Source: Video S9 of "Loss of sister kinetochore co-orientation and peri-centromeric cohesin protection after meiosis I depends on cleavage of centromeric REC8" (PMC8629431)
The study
The authors use mouse oocytes, with genetic changes, mRNA injection and transfer of spindles with their chromosomes between cells, to study how sister kinetochore orientation and the cohesin near centromeres are controlled from meiosis I to meiosis II.

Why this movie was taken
It tests an engineered SGOL2 (a shugoshin-family protein) tagged with eGFP and carrying three TEV protease sites at cysteine 706 (SGOL2-TEV706). Three panels side by side, all live Sgol2 (-/-) oocytes: left, eGFP-CENPC with TEV expressed at meiosis I (labelled MITEV); middle, SGOL2-TEV706 with catalytically dead TEV (MITEVC151A); right, SGOL2-TEV706 with active TEV (MITEV). SGOL2-TEV706 was expressed from the germinal vesicle stage. Magenta is H2B-mCherry (chromosomes). Green is eGFP-CENPC (kinetochores) on the left, SGOL2-TEV706 in the other two. The grey background looks like transmitted light. Confocal; the methods give 26 sections 2 µm apart every 15 min. No clock or scale bar is visible in the frames shown.

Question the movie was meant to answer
How do the chromosomes behave through meiosis I in each condition, and does TEV activity make a difference?

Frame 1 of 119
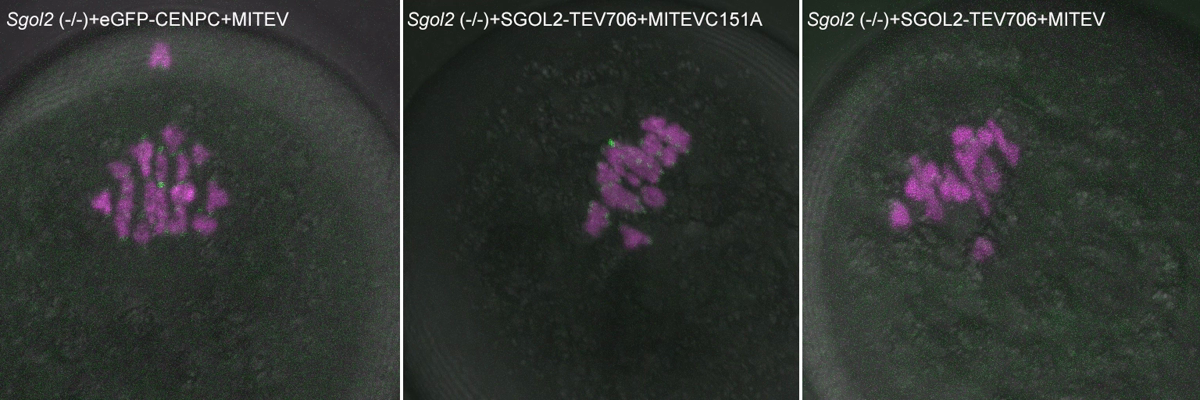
Each mouse oocyte carries homologous chromosomes joined as bivalents, held by REC8 cohesin along the arms beyond crossovers. In normal meiosis I, the two sister kinetochores of each homolog act as one and microtubules pull homologs toward opposite poles. Separase then cleaves arm cohesin, while SGOL2 recruits PP2A to keep centromeric cohesin uncleavable, so sisters stay paired until meiosis II. In earlier work, SGOL2 also recruited MCAK, limited bivalent stretching and helped silence the spindle checkpoint [PMC3816256]. Here SGOL2-TEV706 replaces the missing protein, and active TEV tests what happens when it is cut at cysteine 706.

All three oocytes hold condensed chromosomes and show no divided chromosome sets, so they are probably in meiosis I before anaphase. In the oocyte without SGOL2, many bivalents lie as parallel rods, as if stretched along the spindle axis, while one chromosome mass sits apart near the cortex. With dead TEV, most chromosomes form a compact oblique band carrying about a dozen SGOL2 foci. With active TEV they are more loosely arranged, one lies apart, and no SGOL2 foci stand out clearly from a brighter background. Cleavage could explain that, but so could low expression or focal plane, and incomplete congression is equally possible for the outliers.

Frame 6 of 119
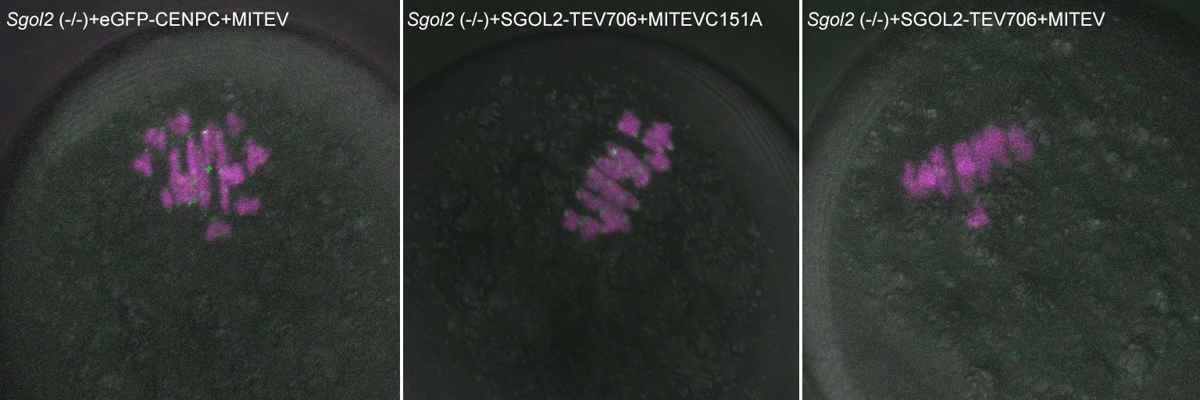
The spindles are still gathering and aligning bivalents, and no oocyte has entered anaphase. The repositioning appears as one jump, probably a single 15-minute sampling step, so its speed cannot be resolved.

With dead TEV, the straggling chromosome has joined the oblique band, and the bivalents lie more regularly across it. With active TEV, the loose set has tightened into a plate, leaving one chromosome outside. Its earlier looseness therefore now looks more like incomplete congression than an effect of SGOL2 cleavage.

The oocyte without SGOL2 no longer shows its near-cortical chromosome mass, which may have joined the spindle or left the imaged volume. Its bivalents remain long parallel rods, with CENPC foci at several ends. Mouse centromeres sit near chromosome ends, so this fits homologous kinetochores being pulled apart while arm cohesin still holds, and supports the stretching suggested earlier. The plates in both SGOL2-TEV706 oocytes are more compact, consistent with SGOL2 restraining stretch, though spindle tilt could contribute.

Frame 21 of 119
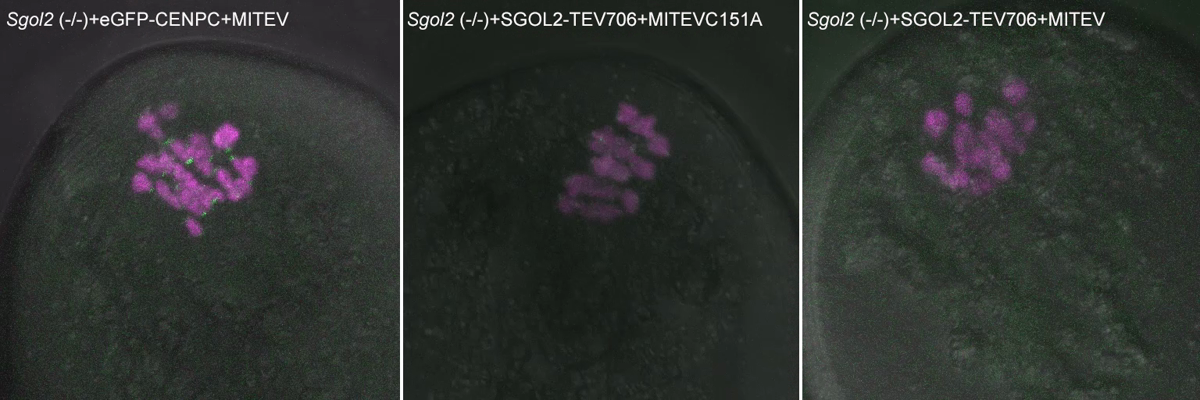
All three oocytes remain in meiosis I, with spindles still moving and turning intact bivalents. No chromosome set has split toward opposite poles, so neither SGOL2 loss nor active TEV has visibly triggered anaphase. The changes again come in steps, probably three 15-minute samples.

Without SGOL2, the long rods give way to a clustered view, then to shorter, oblique rods with CENPC foci at several ends and gaps. Relaxed tension or spindle tilt could explain this, so the earlier case for excess stretching is weaker. The near-cortical mass reappears for one step, then vanishes again. It had therefore probably left the imaged volume before, although a chromosome shuttling to and from the spindle is possible.

With dead TEV, the plate loosens, then regroups. Its SGOL2 foci fade from about a dozen to about two; the chromosomes dim too, so part of this is probably a deeper plate rather than SGOL2 leaving centromeres. With active TEV, the straggler is no longer distinct, but the plate opens into a rounded cluster, either because it turned toward pole-on view or because alignment was lost. Single chromosomes at this resolution cannot reveal sister cohesion.

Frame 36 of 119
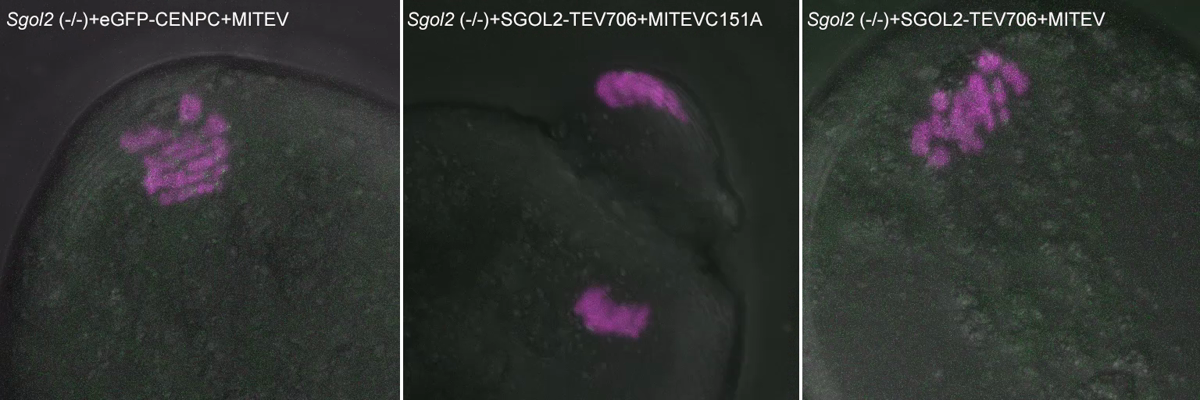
The oocyte with dead TEV has started anaphase I, while the other two still hold intact bivalents. SGOL2-TEV706 foci sit on the plate just beforehand. Within probably one 15-minute sample, the chromosomes split into two similar sets, with one remaining focus on the poleward side of a set, as expected if centromeres lead. Separase has presumably cleaved arm cohesin, so this uncut SGOL2 permits homologs to part. A sample later, one set sits in a large protrusion, the forming polar body, and the other in the oocyte. The sets first lay side by side beneath the cortex, so the spindle or whole cell must have turned. Both sets are now compact, and sister cohesion cannot be judged.

With active TEV, the bivalents regain an oblique plate near the cortex, so the earlier rounded cluster was probably a tilted view. Without SGOL2, long parallel rods return, reviving the case for stretching. The later anaphase in these two could be ordinary variation in timing, but it also fits SGOL2's part in silencing the spindle checkpoint: in other work, oocytes lacking SGOL2 extruded polar bodies about 2 h late [PMC3816256].

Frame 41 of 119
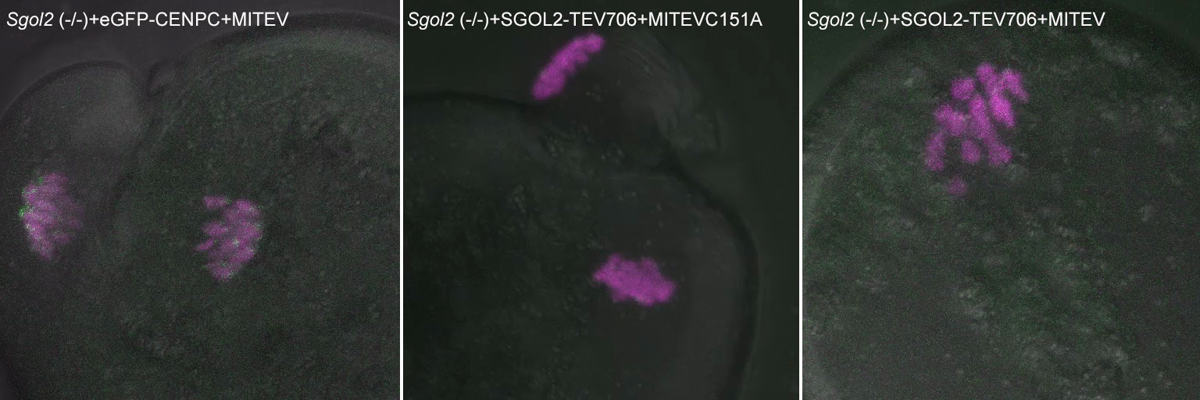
The oocyte lacking SGOL2 has now entered anaphase I, so SGOL2 is not needed to trigger homolog separation. In other work, 61% of such oocytes still extruded a polar body, against 88% of controls [PMC3816256]. In a single jump, probably one 15-minute sample, its long bivalents give way to two similar chromosome sets, one in a bulging polar body set off by a cortical cleft. CENPC foci line the outer face of the polar body set and also mark the outer side of the oocyte set, while rod-like arms trail toward the middle. Kinetochores are therefore leading to opposite poles, and separase has presumably released arm cohesin. Without SGOL2, centromeric cohesin should be cleaved at the same time, but sister centromeres cannot be resolved here.

With dead TEV, both sets stay compact in polar body and oocyte, and the polar body set has turned or shifted. With active TEV, the bivalents are still undivided; their plate has loosened and one chromosome lies at its edge, from spindle tilt or imperfect alignment. Its later anaphase could be ordinary variation or slower checkpoint silencing.

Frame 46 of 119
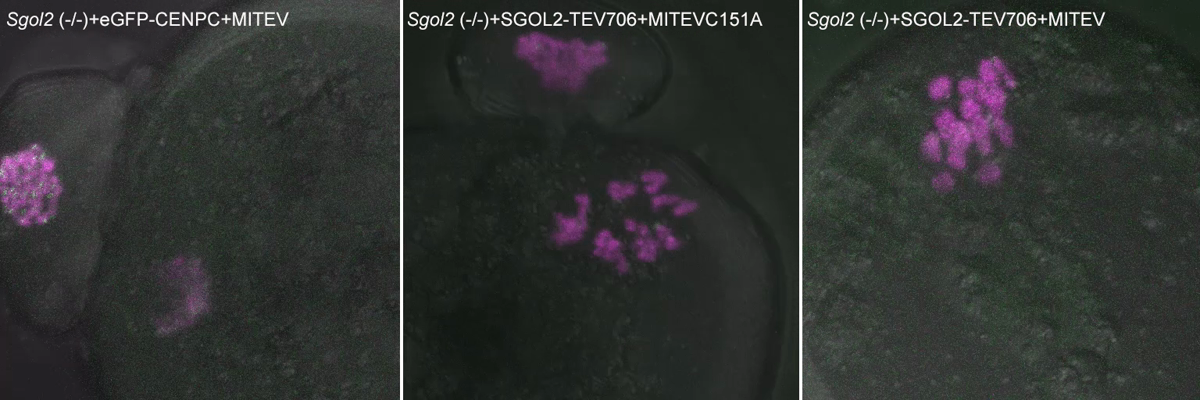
The oocyte with dead TEV is moving from anaphase I toward meiosis II, as its retained chromosomes come apart from one another without decondensing. Within one jump, probably a single 15-minute sample, its compact set opens into a loose ring of separate bodies beneath the cortex, as expected while a new spindle is assembling. Several bodies are elongated or lobed, which fits dyads whose sisters are still joined near centromeres by SGOL2-protected cohesin, but overlapping chromosomes could look the same. Its polar body is now rounded, with only a narrow neck to the oocyte, so cytokinesis is nearly complete.

Without SGOL2, the polar body set has turned toward a pole-on view, spreading CENPC foci across its face. The oocyte set is a dim arc, either curving around the spindle pole or partly out of focus, so loss of sister cohesion cannot yet be judged.

With active TEV, bivalents shift within the cluster but have not divided. The delay relative to both neighbours continues, though one oocyte cannot tie it to SGOL2 cleavage.

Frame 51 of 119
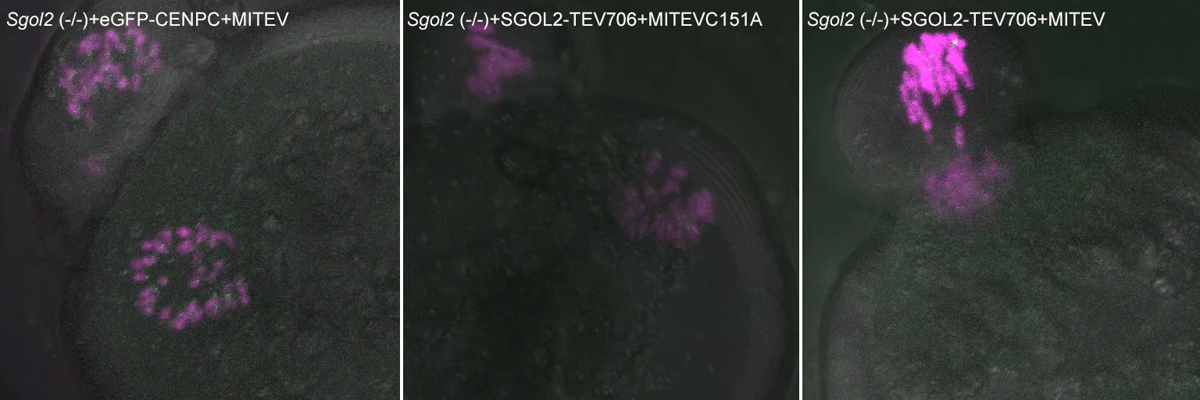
The oocyte with active TEV has now entered anaphase I, so TEV activity has not blocked homolog separation. Both oocytes without intact SGOL2 divided after the dead-TEV oocyte, which could be ordinary variation or slower silencing of the spindle checkpoint. Within one jump, probably a single 15-minute sample, one chromosome set has moved into a bulging polar body. Its rod-like arms trail behind, and a bright SGOL2-TEV706 focus sits at its outer end, where leading centromeres should be. Some uncut protein, or a tagged fragment, therefore remains on chromosomes. One rod lies between the sets, either a lagging chromosome or a long trailing arm. The oocyte set is out of focus near the neck, so sister cohesion cannot be judged.

Without SGOL2, the retained set has opened into a ring of many small, mostly simple bodies, apparently more than the 20 dyads of a normal mouse oocyte. This suggests that unprotected centromeric cohesin was lost at anaphase I, freeing single chromatids, though dyad arms could inflate the count. The polar body chromosomes have loosened too.

With dead TEV, the oocyte chromosomes have regrouped into a looser cluster, probably on a meiosis II spindle.

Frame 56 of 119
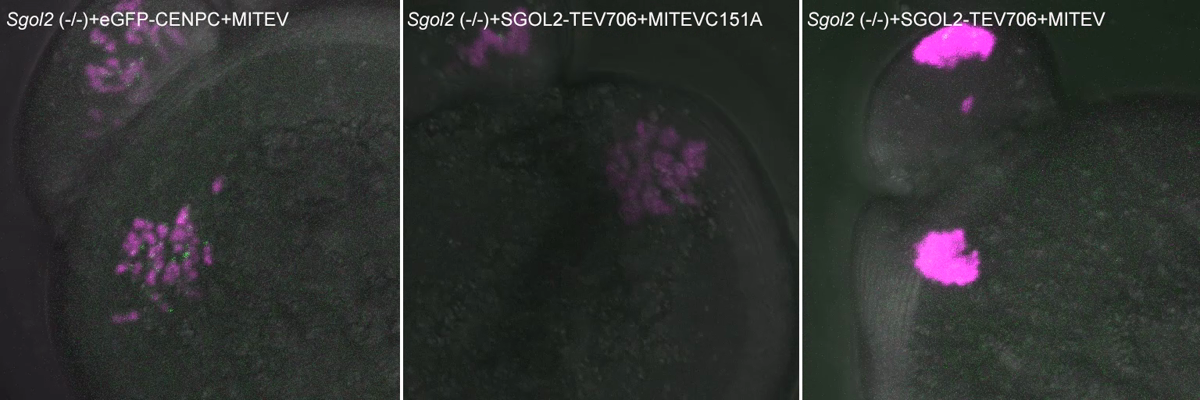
The oocyte with active TEV has finished pulling its homologs apart and is in late anaphase or telophase I. Within one jump, probably a single 15-minute sample, both chromosome sets have packed into dense masses, one against the far side of the polar body and one in the oocyte, with a furrow between them. One small body remains behind in the polar body, so the rod seen between the sets was probably a lagging chromosome or a freed chromatid rather than a trailing arm. The masses are too dense and bright to judge sister cohesion.

Without SGOL2, the retained ring has collapsed into a cluster of small bodies, with CENPC foci scattered among them and several bodies stranded on opposite sides. Single chromatids have no sister to provide opposing tension, so they cannot align stably on a meiosis II spindle; the scatter supports lost cohesion, although early congression could look similar.

With dead TEV, the chromosomes stay together in one rounded cluster without clear outliers, as expected if dyads persist.

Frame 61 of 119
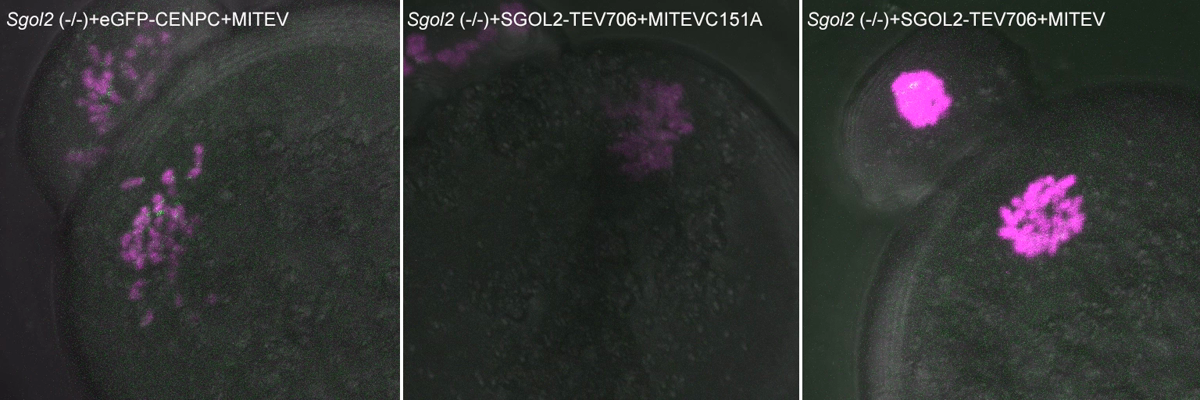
The oocyte with active TEV has left anaphase I and is moving toward meiosis II. In one jump, probably a single 15-minute sample, its retained mass opens into a ring-like cluster of short, still condensed rods, while the polar body set stays packed. This is the step the dead-TEV oocyte took earlier, presumably as a new spindle forms around the chromosomes. The rods overlap too much to tell dyads from chromatids, so the effect of SGOL2 cleavage on cohesion remains open. The stray polar body chromosome is no longer visible; it may have joined the main set or left the imaged volume.

Without SGOL2, the small bodies spread further, with more of them now stranded on each side of the central cluster. Continued scattering, rather than congression, strengthens the case for single chromatids that cannot biorient.

With dead TEV, the chromosomes remain together in a narrower group, compatible with dyads aligning on a meiosis II spindle, though the set is dim and may simply have turned.

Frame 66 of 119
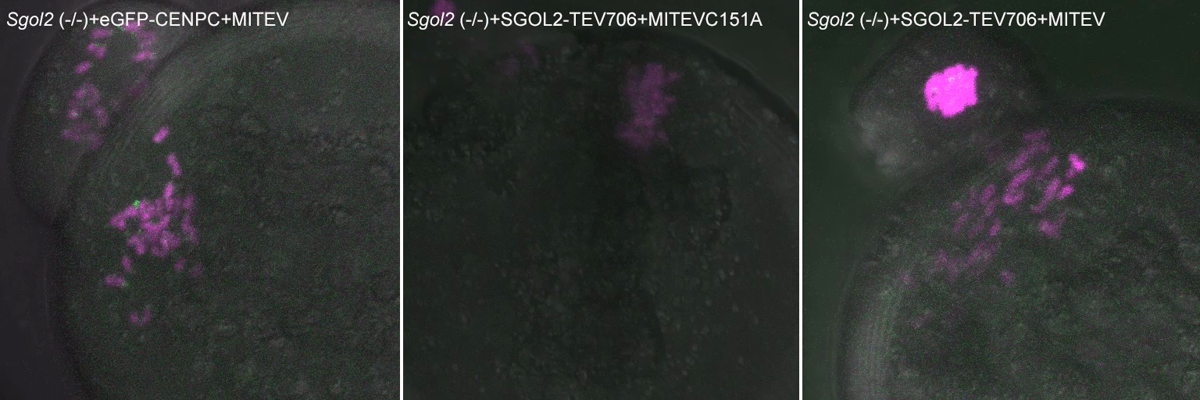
The oocyte with active TEV now looks as though its sister chromatids have come apart, the first clear sign that cutting SGOL2 matters. Within one jump, probably a single 15-minute sample, its retained ring breaks into many thin, separate rods strewn along the cortex. Most lie parallel to the direction of spread, as if the meiosis II spindle is drawing unpaired chromatids toward its poles. Cohesion was probably lost earlier, at anaphase I, when cleaved SGOL2 would have left centromeric REC8 open to separase; the new spindle then exposes the loss. Dyads that have not yet congressed could also scatter, and the dim rods cannot be counted reliably. The polar body set stays packed.

Without SGOL2, chromosomes remain strung out on both sides of a central cluster, so the two oocytes now resemble each other. With dead TEV, the set has narrowed into a plate-like band without stragglers, fitting dyads biorienting under sister tension, although a turn of the spindle could contribute.

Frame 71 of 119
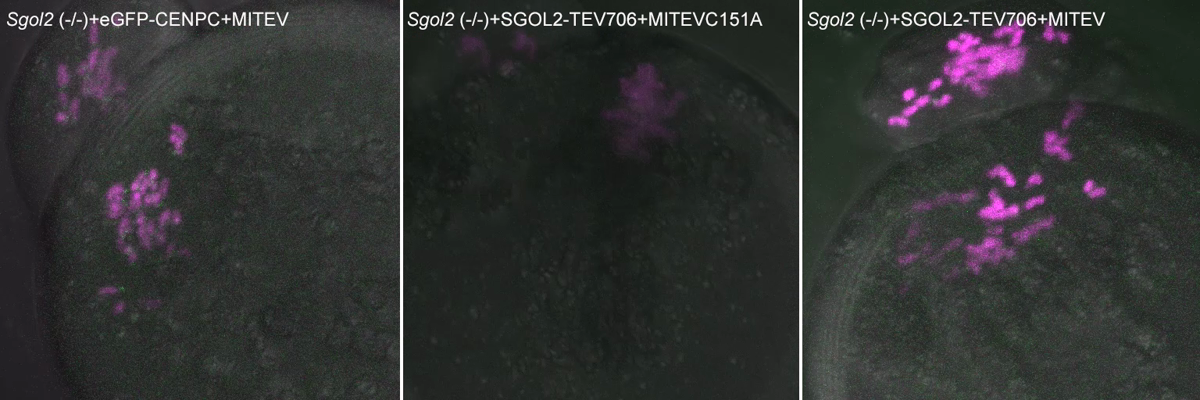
The oocyte with active TEV fails to gather its retained chromosomes into a plate, as expected if cutting SGOL2 left chromatids without sisters to pull against. Within one jump, probably a single 15-minute sample, they scatter more widely, with some stranded toward the polar body and a lone one at the edge of the scatter. Its packed polar body set also breaks into many short, simple bodies that stay condensed, suggesting that the polar body is still in an M-phase-like state and perhaps that freed chromatids went to both products of anaphase I. Several bodies in the oocyte are long or bent and could be dyads or overlapping chromatids.

Without SGOL2, the central cluster has rounded up, but stragglers remain on both sides, so congression still fails. With dead TEV, the plate-like band broadens without shedding chromosomes, probably because the spindle turned, and still fits intact dyads.

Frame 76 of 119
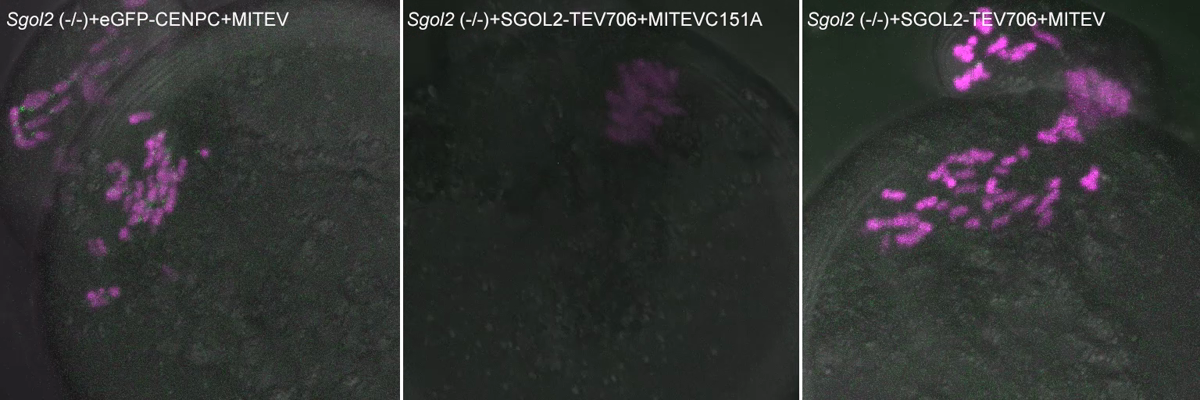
The oocyte with active TEV now shows the chromosome state expected if cutting SGOL2 let separase remove centromeric cohesin at anaphase I. Within one jump, probably a single 15-minute sample, its retained set resolves into many short, mostly simple rods spread along the cortex, apparently more than 20. Most lie roughly parallel, as if spindle microtubules hold each chromatid without an opposing sister, though a few V-shaped or forked bodies could still be dyads or overlaps. Several separate bodies remain in the polar body, and a dim, out-of-focus mass lies where polar body and oocyte meet, so it could belong to either.

Without SGOL2, the retained cluster lengthens into small bodies with scattered CENPC foci, and stragglers persist on both sides. Its polar body chromosomes string out into rows, so they too remain condensed and mobile.

With dead TEV, the set stays one compact, straggler-free group, still fitting dyads under balanced tension, although its dimness hides individual chromosomes.

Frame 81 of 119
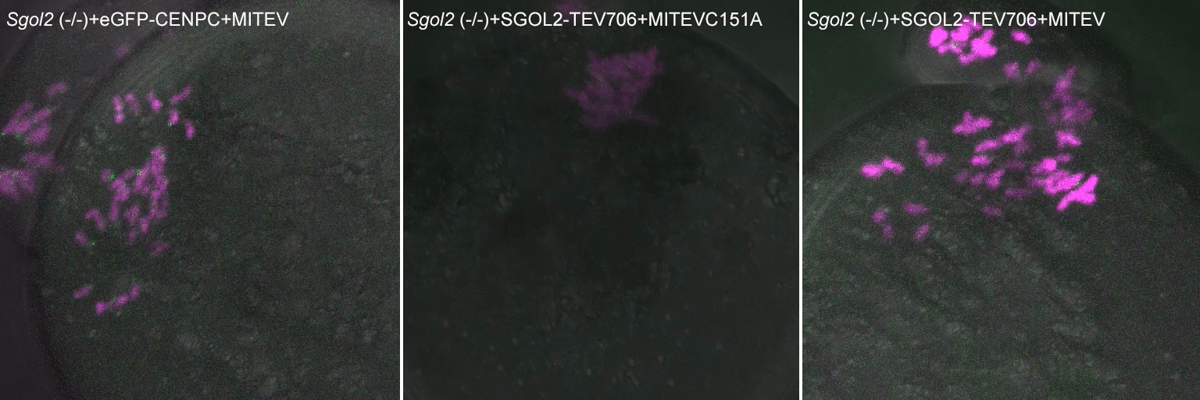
Both oocytes that lack intact SGOL2 keep moving their chromosomes without aligning them, as expected for single chromatids that microtubules pull one way and then another. Within one jump, probably a single 15-minute sample, the oocyte without SGOL2 goes from one or two chromosomes beyond the far side of its central cluster to a separate group of about six. Stragglers persist on the opposite side, so chromatids probably collect near both spindle poles while others remain between them.

With active TEV, the rods redistribute, with a bright clump at one end and isolated bodies at the other. Some clumped bodies are long or forked, so a few dyads or overlaps remain possible. The dim mass at the polar body boundary now loosens into short bodies straddling it, so some may belong to the oocyte.

With dead TEV, the set widens and shows ragged, rod-like edges but sheds no chromosomes. Spindle rotation probably explains this, and cohesive dyads still fit.

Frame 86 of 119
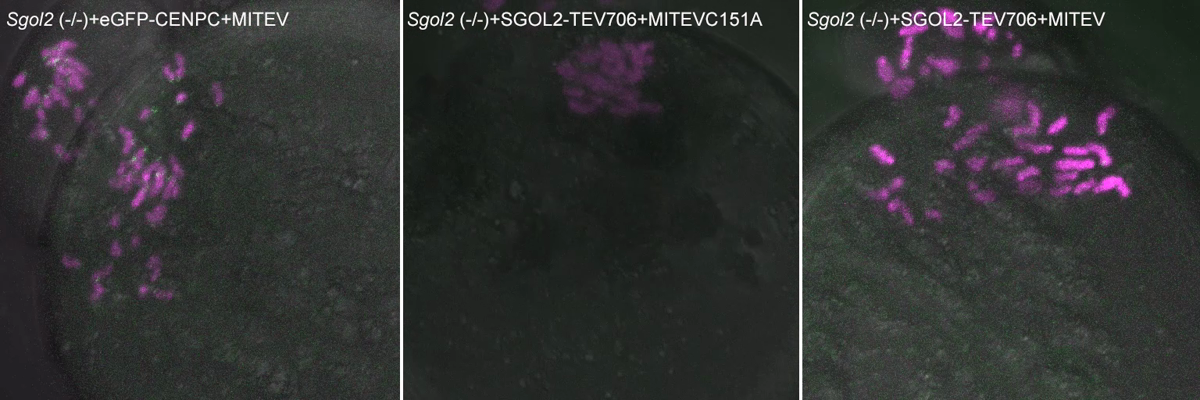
Cutting SGOL2 appears to have left the active-TEV oocyte with mostly single chromatids, and its forked bodies now look more like overlaps than dyads. Within one jump, probably a single 15-minute sample, the clump at one end of the scatter loosens into separate, nearly parallel, unbranched rods. More than 20 bodies lie across the oocyte's chromosome set, though a few hooked ones remain ambiguous. The parallel rods probably follow microtubules, but without a sister pulling back many crowd one end while about six stay at the other, so no plate forms. Polar body chromosomes also spread into individual rods, so they remain condensed.

Without SGOL2, the chromatids that formed distinct groups beyond the central cluster now string out on both sides of it, so they are still being moved without stable alignment. Its polar body set opens into many small bodies with CENPC foci.

With dead TEV, the set becomes blockier but sheds nothing, which still fits dyads held by sister cohesion.

